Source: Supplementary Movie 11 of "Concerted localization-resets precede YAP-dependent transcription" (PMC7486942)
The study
The authors tag YAP and reporters of its target genes at their native loci in human cells, and film where YAP is and when the target genes are transcribed under different stimuli.

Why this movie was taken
It follows RNA from one YAP target gene, ANKRD1, in MCF10A human breast epithelial cells. A 24xMS2 cassette was knocked into the 3' UTR of ANKRD1, and the cells express MCP-mNeon-NLS, a green fluorescent coat protein that binds MS2 RNA (shown in grey). The protein carries a nuclear localization signal, so nuclei are visible; its level varies from cell to cell. A sharp bright spot inside a nucleus is read as a transcribing locus; small spots outside nuclei are counted as transcripts. Cells were starved of serum (20 h in the methods), then given serum during filming; a red border and the label "Serum added" mark this. Single panel, 50 frames, clock 0 to 245 min, so about 5 min per frame. Scale bar 20 µm.

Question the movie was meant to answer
Do the number and location of ANKRD1 transcripts change after serum is added, and if so, when?

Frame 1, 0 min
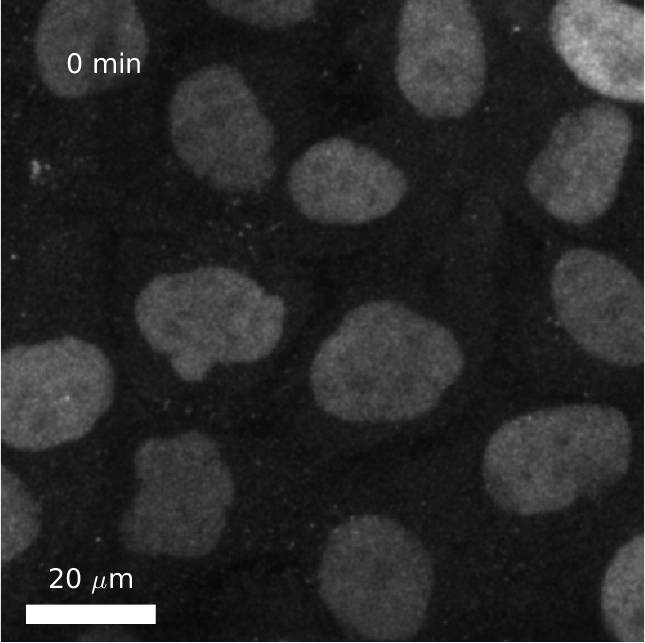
These MCF10A epithelial cells carry a reporter for when the YAP target ANKRD1 is transcribed and where its RNA goes. YAP has no DNA-binding domain of its own and works mainly through TEAD factors. In other work, serum lipids such as LPA and S1P signal through G-protein-coupled receptors and Rho to restrain LATS kinases, letting YAP act in the nucleus; serum also activates SRF, which could contribute here. Each tagged ANKRD1 RNA carries 24 MS2 hairpins that gather many MCP-mNeon molecules into a spot. Because the hairpins lie in the 3' UTR, a locus lights up only once polymerases near the end of the gene. Exported RNAs carry coat protein into the cytoplasm, while the NLS holds unbound protein in the nucleus.

After starvation, the cells appear to be at low ANKRD1 output. Nearly all nuclei hold only diffuse coat protein; one at the left edge has a small bright focus, possibly an active locus. The cytoplasm contains sparse, faint specks, probably residual transcripts, though the brighter clump at upper left could be a coat-protein aggregate. One nucleus in the close-up is barely visible, so that cell makes little coat protein and could hide RNA. Serum will test whether the quiet loci can be switched on.

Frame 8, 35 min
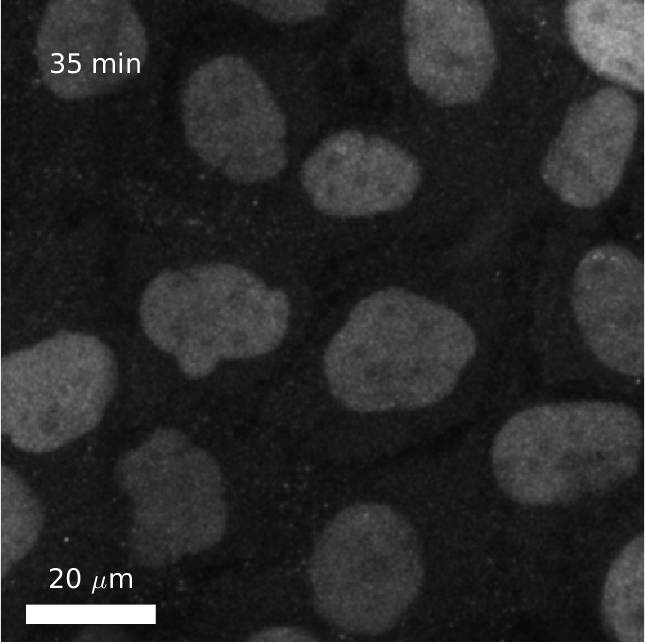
The starved cells stay at low ANKRD1 output for these 35 minutes, with no serum yet, so this stretch serves as the baseline. Basal transcription is weak and confined to single nuclei firing at different times. The focus in the left-edge nucleus is visible to 15 min and gone by about 20 min, as expected if a burst ended and its RNAs were released, though the locus could also have drifted out of focus. The lobed nucleus left of centre shows one beside its right-hand notch at 15 min and again at 25 to 30 min, and the bottom-centre nucleus carries one at its upper rim from about 20 min. A focus that keeps or regains its place fits a tethered locus better than a diffusing RNA. In the right-edge nucleus below the upper-right one, a few small foci are clear near the upper rim from about 25 to 35 min; several dim points side by side could be individual nuclear RNAs as easily as an active locus.

Cytoplasmic specks stay sparse, with no sustained build-up, so these weak events add little RNA. The upper-left clump fades, which makes a stable coat-protein aggregate less likely, although movement out of the focal plane would look the same.

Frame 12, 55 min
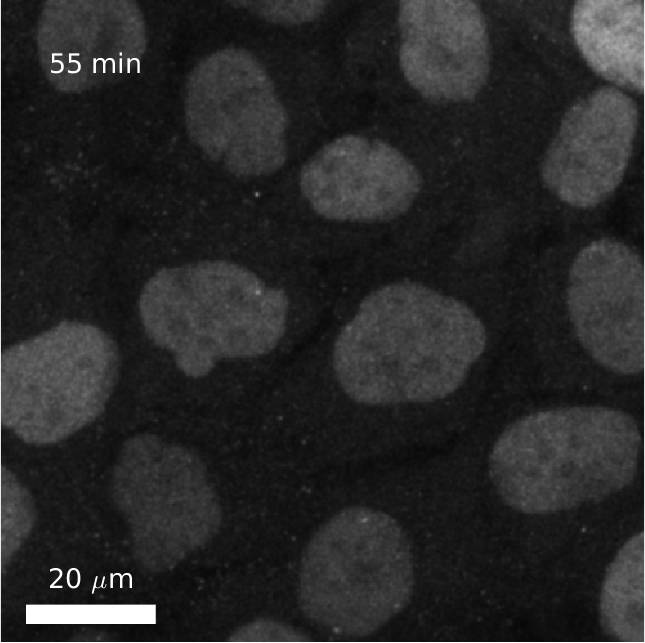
The starved cells remain at basal ANKRD1 output, with weak foci appearing in a few nuclei at different times rather than together. With no serum added yet, this asynchrony fits sporadic, locus-by-locus initiation from residual YAP–TEAD or SRF activity, not a shared signal. The lobed nucleus left of centre again shows a compact focus beside its right-hand notch, clear at 55 min, where one was seen up to 30 min. Recurrence at one site suggests a single locus firing in separate bursts. The bottom-centre nucleus keeps the focus it has held at its upper rim since about 20 min, so a basal burst can apparently last tens of minutes. The large central nucleus carries a weak one inside its left rim from about 45 min. The right-edge nucleus retains only faint points near its upper rim by 55 min. Spots so close to a nuclear edge could still be single RNAs.

Cytoplasmic specks still show no sustained rise. The upper-left patch is visible again as a scatter of separate dim points, which fits a few individual RNAs moving through the focal plane better than one solid aggregate.

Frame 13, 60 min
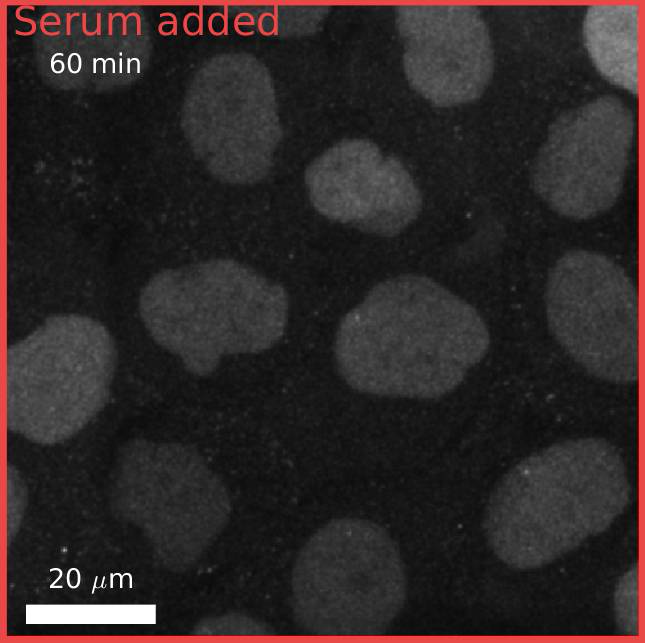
Serum has just reached the cells, and ANKRD1 shows no shared response yet. The lower-right nucleus gains a small focus near its upper-left rim, while the lobed nucleus loses the focus it had at 55 min. The large central nucleus and the bottom-centre nucleus keep the rim foci they had before serum, the central one slightly clearer. This mixture of gain, loss and persistence resembles the baseline. A delay is expected: receptors must signal through Rho or SRF, YAP must act with TEAD, and polymerases must cross roughly 9 kb to reach the MS2 hairpins, probably several minutes in all. The new focus could therefore be a basal burst or a single RNA, or at most a very first responder.

Specks are more visible between the central and lower-right nuclei, but new RNAs would hardly have been exported already, so these are more likely older transcripts. Neighbouring nuclei shift by different amounts, up to almost 3 µm against about 0.5 µm in a usual step, and the lower-right one tilts, so cells may be changing tension, perhaps through serum-driven Rho contractility, although the medium change itself could disturb them. The smoother, dimmer nuclei suggest a focal change, which could also alter which spots are seen.

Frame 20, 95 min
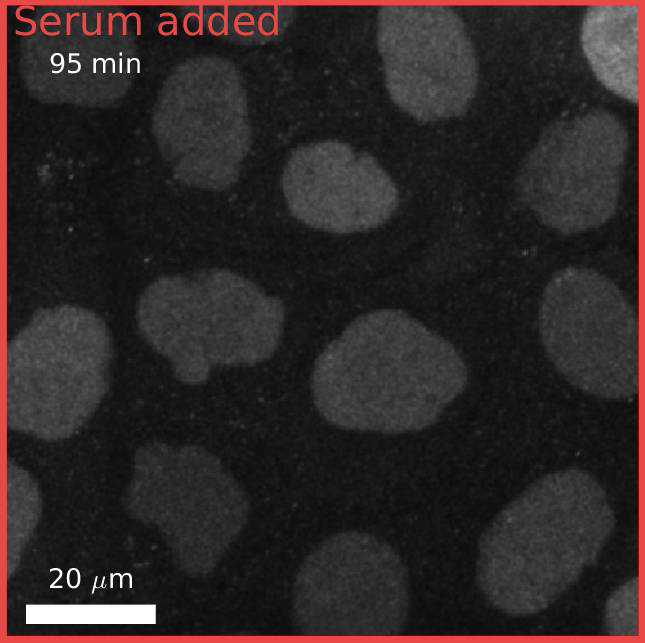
ANKRD1 still shows no shared response about 35 min after serum, but one locus has probably switched on firmly. In the right-edge nucleus a focus is faint near the upper rim at 75 min, bright from 80 to 90 min, and present as two close points at 95 min. Its position, near the foci seen before serum, favours a tethered locus that has restarted; the pair could be two alleles, sister copies or a released RNA. The central nucleus keeps its rim focus until about 70 min, then it weakens and is faint at 95 min, while the lower-right nucleus loses its upper-left focus by about 70 min.

Specks are beginning to collect from about 80 min above the upper right-edge nucleus and in the space between the central and right-hand nuclei, while most other areas stay sparse. This could be the first exported RNA, though a lasting focal change since serum may also reveal old transcripts. In a companion movie of the same study, YAP is still largely outside nuclei 15 min after serum and has entered most of them by 30 to 45 min, so YAP entry could account for much of the delay, if these cells behave alike. Nuclei drift by about 2 to 6 µm in different directions, suggesting the cells are moving or remodelling adhesions, possibly without serum's help.

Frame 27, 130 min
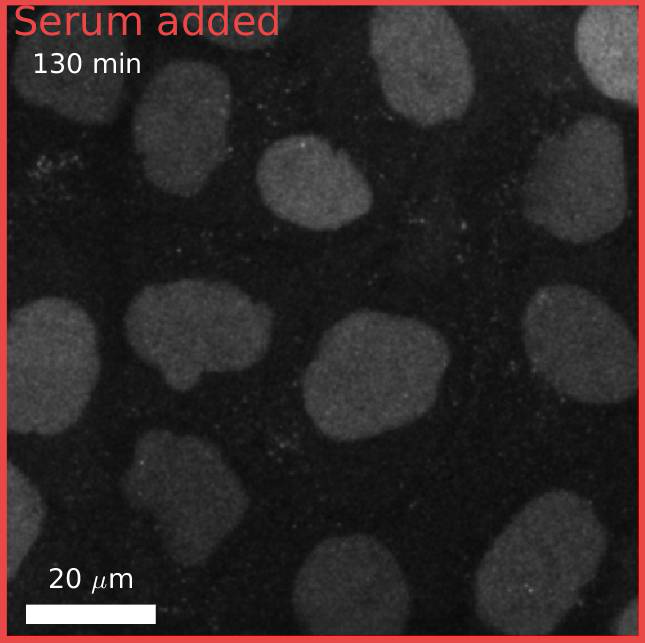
The cells are beginning to hold more ANKRD1 RNA in their cytoplasm, a modest change that could be a serum response. From about 100 min, 40 min after serum, specks around the small notched nucleus become about three times as numerous and stay so through 130 min. Those between the central and right-hand nuclei also persist, and from about 120 min more appear below the lobed nucleus. Persistence across several frames and regions favours newly exported transcripts outpacing decay, although a slight focal change could contribute.

Nuclear activity remains uneven, but it is not always brief. The right-edge nucleus keeps its upper-rim focus throughout, weaker by 130 min, so that locus has probably been active for about 50 minutes. The lower-right nucleus holds one or two foci in its lower half from about 115 min. By 130 min the notched nucleus has gained a sharp focus near its upper rim, and the lower-left nucleus has a small one near its upper-left edge; these may be loci firing or single RNAs, and most nuclei show none. The cells are therefore probably adding RNA through a few prolonged bursts and other weak ones, some outside the focal plane, rather than through strong synchronous activation.

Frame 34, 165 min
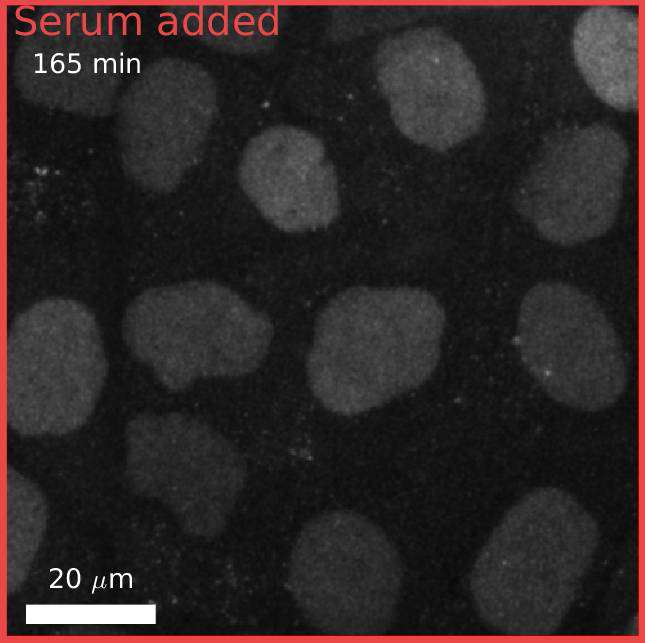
The cells keep a modestly raised cytoplasmic pool of ANKRD1 RNA more than an hour and a half after serum, while their loci still fire at different times. Specks become more numerous between the lower-left and bottom-centre nuclei from about 140 min and remain there at 165 min. Others persist around the notched nucleus, above the upper right-edge nucleus and in the upper-left patch. Spread over several cells, this supports continued export of transcripts, though the gain is small. The brightest specks may be several RNAs close together.

The clearest candidate for transcription is in the right-edge nucleus beside the central one. Its old upper-rim focus fades at about 135 min, and another builds inside the lower-left rim, faint at 140 min, sharp at 150 min, weaker at 155 min and sharp again at 160 to 165 min. Holding one place for about 25 min fits a tethered locus, perhaps the other allele. Spots at and just outside its left rim from 150 min could be exported RNA. The lower-left nucleus keeps a small focus near its upper-left edge from 140 to 155 min, and the top nucleus has one at 165 min. The notched nucleus had lost its focus by 135 min, so that was a brief burst or a passing RNA. Serum may raise the chance of firing without synchronising loci.

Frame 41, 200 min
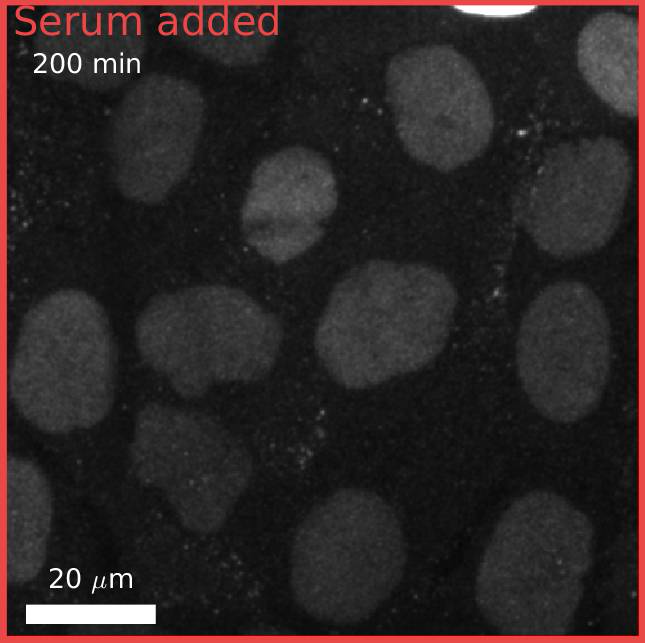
The cells still hold a modestly raised cytoplasmic pool of ANKRD1 RNA more than two hours after serum, and it is now rearranging more than it grows overall. Specks that were already above and beside the upper right-edge nucleus brighten from about 175 min. By 190 to 200 min they also form a loose column between the central nucleus and its right-hand neighbours. The column could follow a cell margin where RNAs collect, though clustered aggregates would look similar. The patch between the lower-left and bottom-centre nuclei persists and thickens, while other areas stay sparse, so accumulation differs between cells.

Single loci still fire in turn. The focus inside the lower-left rim of the right-edge nucleus flickers, faint at 170 min, visible at 175 min and gone by 180 min. The upper right-edge nucleus then holds a sharp focus at one place from 175 to 190 min, brightest at 180 min, before it fades by 200 min. This is probably a burst of at least 15 min that could feed the nearby specks, although those specks were there first. The lower-left nucleus shows a small focus at 195 to 200 min.

The notched nucleus develops a groove across it by 195 min, probably an envelope fold under changing cell tension. The intensely bright body entering at the top from 175 min is probably a high coat-protein or rounded cell, not ANKRD1 induction.

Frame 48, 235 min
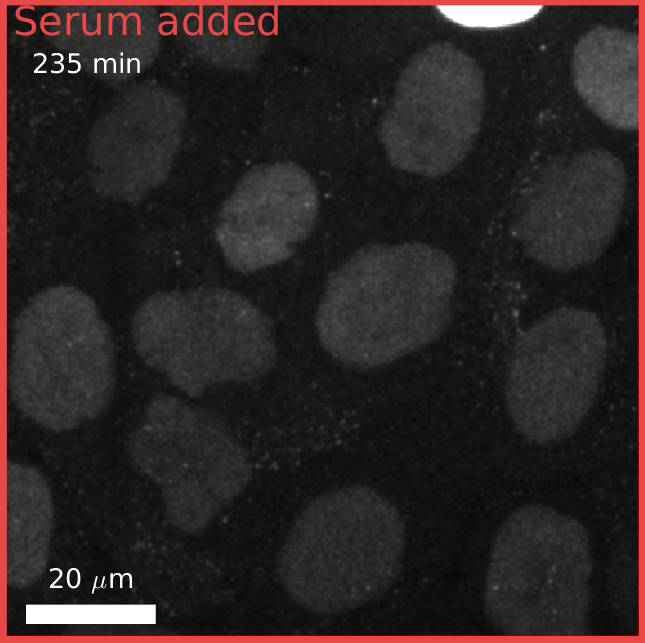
The cells hold a patchy cytoplasmic pool of ANKRD1 RNA about three hours after serum, at or slightly above its earlier level, without any surge in transcription. The pool shifts more than it grows. Between the central nucleus and its right-hand neighbours, specks gather into a bright knot by 215 to 225 min, then loosen into many dimmer points by 230 to 235 min. That dispersal argues against one solid aggregate and favours closely packed RNAs, though they may also be moving through the focal plane. The patch right of the lower-left nucleus likewise spreads into a longer trail, probably carried by cytoplasmic flow or motors as the cells change shape. Specks at the left edge thin out, so gains and losses roughly balance.

A few loci remain active. The upper right-edge nucleus shows a focus at 230 min where its burst sat at 175 to 190 min, which suggests the same locus firing again, and it is weak by 235 min. The lower-left and lower-right nuclei carry several small foci, which could be loci or individual nuclear RNAs. The notched nucleus has a small one at its right rim at 235 min, with specks just outside; it could be a weak burst or a single RNA about to leave. Its groove fades from about 210 min, which fits a reversible envelope fold.

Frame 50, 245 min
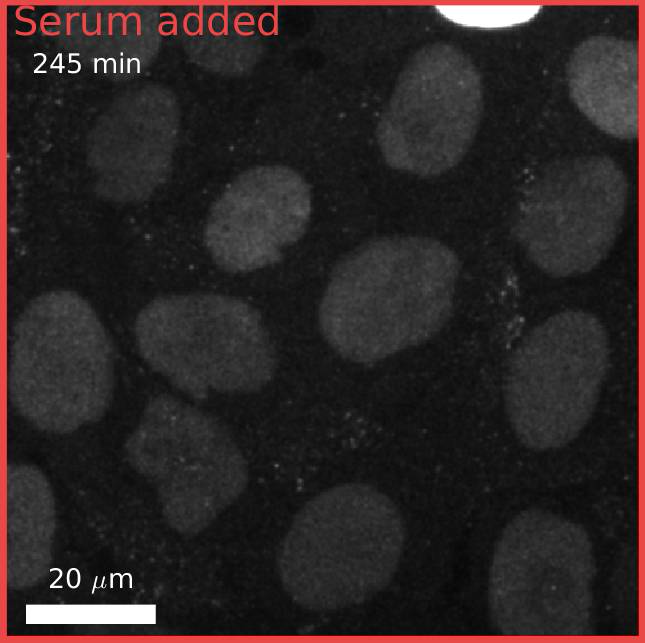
The cells finish the movie about three hours after serum still holding a patchy cytoplasmic pool of ANKRD1 RNA, with no surge from their loci. The specks between the central nucleus and its right-hand neighbours draw into a short bright strand at 240 min, then separate into two clusters by 245 min. The trail right of the lower-left nucleus likewise breaks into small groups. This regrouping within minutes suggests mobile particles, probably RNAs carried by motors or flow, though coat-protein-bound decay fragments in granules would look similar.

Specks reappear along the left edge, so their earlier thinning was probably movement or focal drift rather than decay, weakening my case for balanced gain and loss.

The notched nucleus loses its rim focus by 240 min; the lower-left nucleus still holds small foci and the lower-right one only a single small one at 245 min. Overall, counted cytoplasmic specks rose by about half, starting at about 80 min beside the right-hand nuclei and at about 100 min around the notched one, 20 to 40 min after serum. Unsynchronised bursts, several lasting 15 to 50 min at one site, could supply it, but similar foci were seen before serum and this field has no unstimulated control.

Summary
Serum signals through Rho to free YAP from LATS restraint, so that YAP with TEAD, probably helped by SRF, can raise ANKRD1 transcription (known from other work). Here, MCP-mNeon marks RNAs carrying the MS2 hairpins, at the gene and after export; YAP itself is not seen. In a companion movie of the same study, YAP enters most nuclei between 15 and 45 min after serum.

From 0 to 55 min, starved cells kept low output: cytoplasmic specks were sparse, and single nuclei held weak foci, some for tens of minutes, consistent with occasional basal bursts. Serum appeared at 60 min without a shared response. From about 75 to 80 min the right-edge nucleus held a focus for about 50 min, and specks gathered beside the right-hand nuclei; from about 100 min they multiplied around the notched nucleus, and from about 120 to 130 min between the lower-left and bottom-centre nuclei. They stayed patchy through 245 min, in clusters that regrouped within minutes. Later foci also kept their place for 15 to 25 min, in different nuclei at different times. The cells therefore probably built a modest cytoplasmic pool through unsynchronised bursts, some lying outside the focal plane. Slower RNA decay could also contribute.

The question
Partly. Transcript number appears to rise modestly after serum: counted cytoplasmic specks average about 60 per frame before serum, 77 at 100 to 130 min and 91 at 205 to 245 min, a gain of about half. It begins 20 to 40 min after serum, by region (80 to 100 min), and continues unevenly. The location also shifts: sparse specks at 0 and 55 min give way to cytoplasmic patches at 130, 200 and 245 min, notably between the central nucleus and its right-hand neighbours and between the lower-left and bottom-centre nuclei. A few nuclear foci persist after serum, most clearly in the right-edge nucleus at 75 to 130 min, but comparable ones occurred before it, and no synchronous rise in bright loci is visible, so a transcriptional cause is inferred rather than shown. The count depends on a detection threshold, focus changed when serum was added, an upper-left patch predated serum, and this field has no unstimulated control. Causation and exact onset remain uncertain.

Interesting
1. Cytoplasmic specks cluster and regroup, especially near the right-hand nuclei at 215 to 245 min. RNAs could be held in granules or moved by motors; coat-protein-bound decay fragments could look similar. I am moderately sure of the clustering, not its cause. Test with two-colour FISH for coding sequence and MS2, granule markers, and nocodazole during fast imaging.

2. Foci recur at one place in the same nucleus: beside the notch of the lobed nucleus at 15 to 30 and 55 min, and in the upper right-edge nucleus at 175 to 190 and 230 min. One locus may fire in repeated bursts. I am fairly sure of the recurrence, less of the bursts. Test with a DNA tag on the locus and faster three-dimensional imaging, with and without serum.

3. Coat-protein signal falls by about a quarter in nuclei by 245 min, with nearly a third of that fall in the single step when serum is added. A focal change at that step plus slow bleaching is likeliest; reduced coat-protein supply or export with RNA is possible. I am sure of the dimming. Test with mock-treated cells under different light doses and a cassette-free line.

4. Nuclei change shape: the notched nucleus carries a transverse groove at 195 to 200 min that later fades, and the lobed nucleus is smoother by 245 min. Changing cell tension could do this, and could affect YAP. I am confident of the shapes, unsure of any link to serum or ANKRD1. Test with lamin and actin markers, mock addition and Rho-kinase inhibition.

